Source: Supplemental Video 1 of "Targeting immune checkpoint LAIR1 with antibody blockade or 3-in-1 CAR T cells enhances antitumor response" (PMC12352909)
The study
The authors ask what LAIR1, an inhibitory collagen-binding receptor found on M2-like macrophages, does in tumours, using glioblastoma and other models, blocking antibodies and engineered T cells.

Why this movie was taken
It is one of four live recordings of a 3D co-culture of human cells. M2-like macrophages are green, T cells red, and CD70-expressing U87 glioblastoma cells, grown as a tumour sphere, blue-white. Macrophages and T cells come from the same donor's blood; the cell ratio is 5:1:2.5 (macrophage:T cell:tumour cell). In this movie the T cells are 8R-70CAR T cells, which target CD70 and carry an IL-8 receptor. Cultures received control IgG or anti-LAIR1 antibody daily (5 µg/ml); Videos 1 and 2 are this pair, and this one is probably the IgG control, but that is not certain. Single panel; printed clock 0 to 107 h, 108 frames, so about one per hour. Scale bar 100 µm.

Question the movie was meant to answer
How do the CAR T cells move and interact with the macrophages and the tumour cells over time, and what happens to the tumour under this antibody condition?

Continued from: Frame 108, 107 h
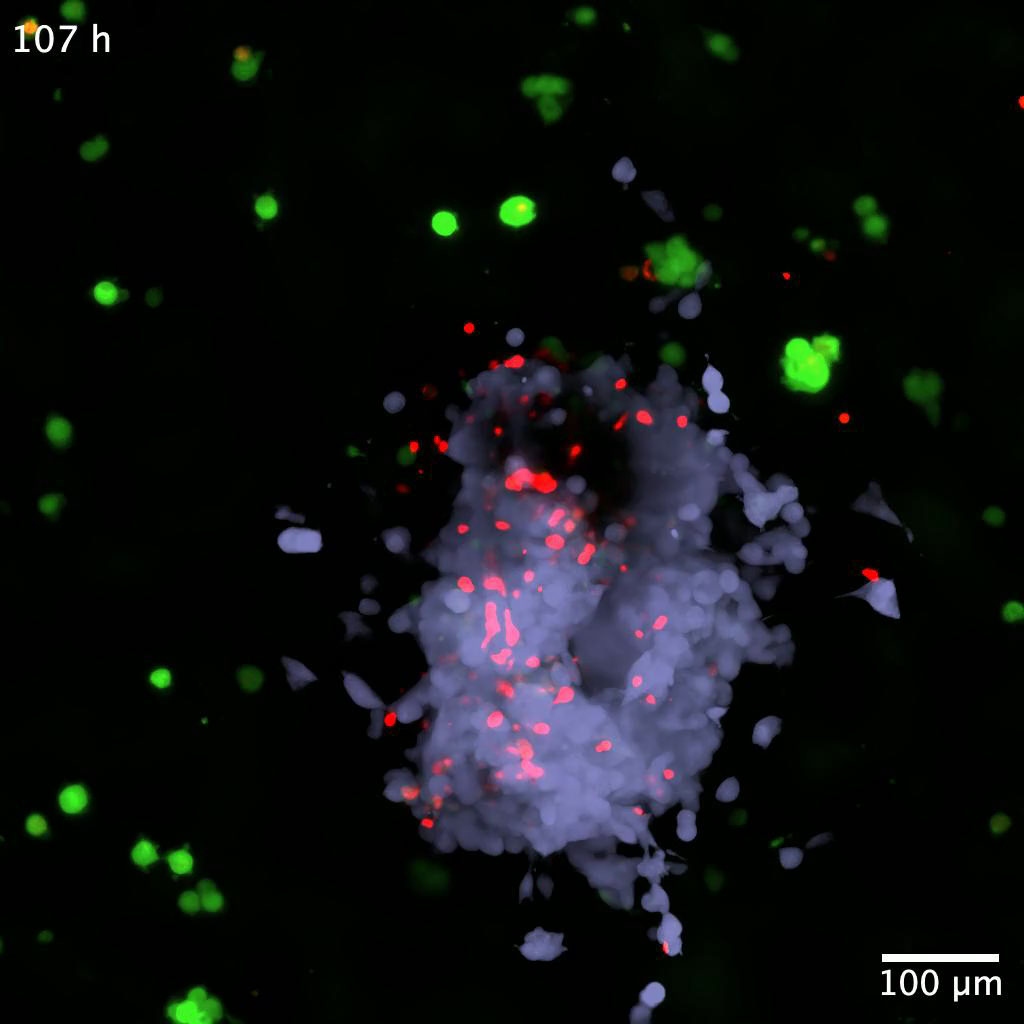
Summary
CD70-directed CAR T cells found and held a glioblastoma sphere but did not eliminate it. They began dispersed (0 h), first clearly touched the tumour at about 2 h, and grouped on its upper lobe by 25–29 h. The share of visible T-cell signal on the tumour rose from about 4% at 0 h to nearly half at 29 h and nine-tenths by 61 h. CD70 binding probably retained them; IL-8 may have helped, since U87 cells express it and IL-8 receptors improve CAR T-cell migration (PMC6728370). Separate T-cell bodies on the tumour doubled from about 20 to 40 between 48 and 75 h while few remained free, so proliferation, hidden arrivals or splitting groups probably added to recruitment.

The tumour loosened, shed motile spindly cells and closed gaps. Loose or surface cells broke up in an apoptosis-like way at 77, 84–85 and 86 h; the last had T cells on or beside it for hours beforehand, the best candidate for a lethal contact. The T-cell-rich upper lobe then fragmented (93–94 h) and opened into a cavity (98–104 h). T-cell killing is the likeliest cause, although focus affects its apparent size. Its wall recovered slightly by 107 h, and a large mass survived. Some tumour cells probably divided (86–87 h).

Most macrophages stayed outside, many in clusters, meeting T cells only briefly; their suppressive activity was not visible.

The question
The movie answers this partly. It shows T-cell behaviour well: dispersed at 0 h, grouped on the upper lobe at 29 h, occupying two lobes at 61 h, and spread across the tumour at 87 and 107 h. T-cell–macrophage contacts are few and mostly transient (29–36 and 71–74 h), and overlap in depth could mimic some. In one companion movie, probably with non-specific T cells, fewer than ten T-cell bodies on average lay on the tumour at any stage, which supports antigen-dependent retention, though those cells may also lack the IL-8 receptor.

The tumour suffers local damage (86–104 h) but persists at 107 h, with loose cells around it. Net killing cannot be measured: there is no death marker, and brightness is matched between frames, which holds the total tumour signal nearly constant. LAIR1's role cannot be judged from one movie per condition. The paired movie has fewer T cells on its smaller tumour, about 30–40% of visible signal late on, and no comparable cavity. That is not what one would expect if this movie is the IgG control, since LAIR1 blockade reportedly improved the CAR T response when M2-like macrophages were present (PMC12352883), so the antibody label needs checking.

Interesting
1. Tumour cells disperse, and the rear lobe opens from about 33 h with few T cells visible there. This could be invasion or escape rather than injury. Tumours in the two companion movies, probably with non-specific T cells, also shed spindly cells and open gaps, so dispersal need not require CD70-directed killing. I am confident of the dispersal, not its cause. Tumour-only and CD70-knockout spheres, with tracked nuclei, would test it.

2. T-cell contact has opposite outcomes. One loose tumour cell crumbles at 86 h after hours of contact, while an outlying cell survives a T cell on or beside it at almost every hour from 94 to 107 h. The survivor may have low CD70 or resist killing, or the T cell may be exhausted or poorly engaged. The two fates are fairly clear; the explanation is a guess. Calcium and caspase reporters, with CD70 staining of survivors, would help.

3. A macrophage cluster above the tumour moves about 30 µm toward it at 61–63 h and about 100 µm more between 87 and 94 h, then stays there, with tumour cells beside it and T-cell signal at its edge by 107 h. It could be migrating and forming a small niche, or drifting. I am confident of the approach, unsure of its function. Faster 3D tracking and chemokine blockade would test directed migration; macrophage depletion would test its effect on T cells.

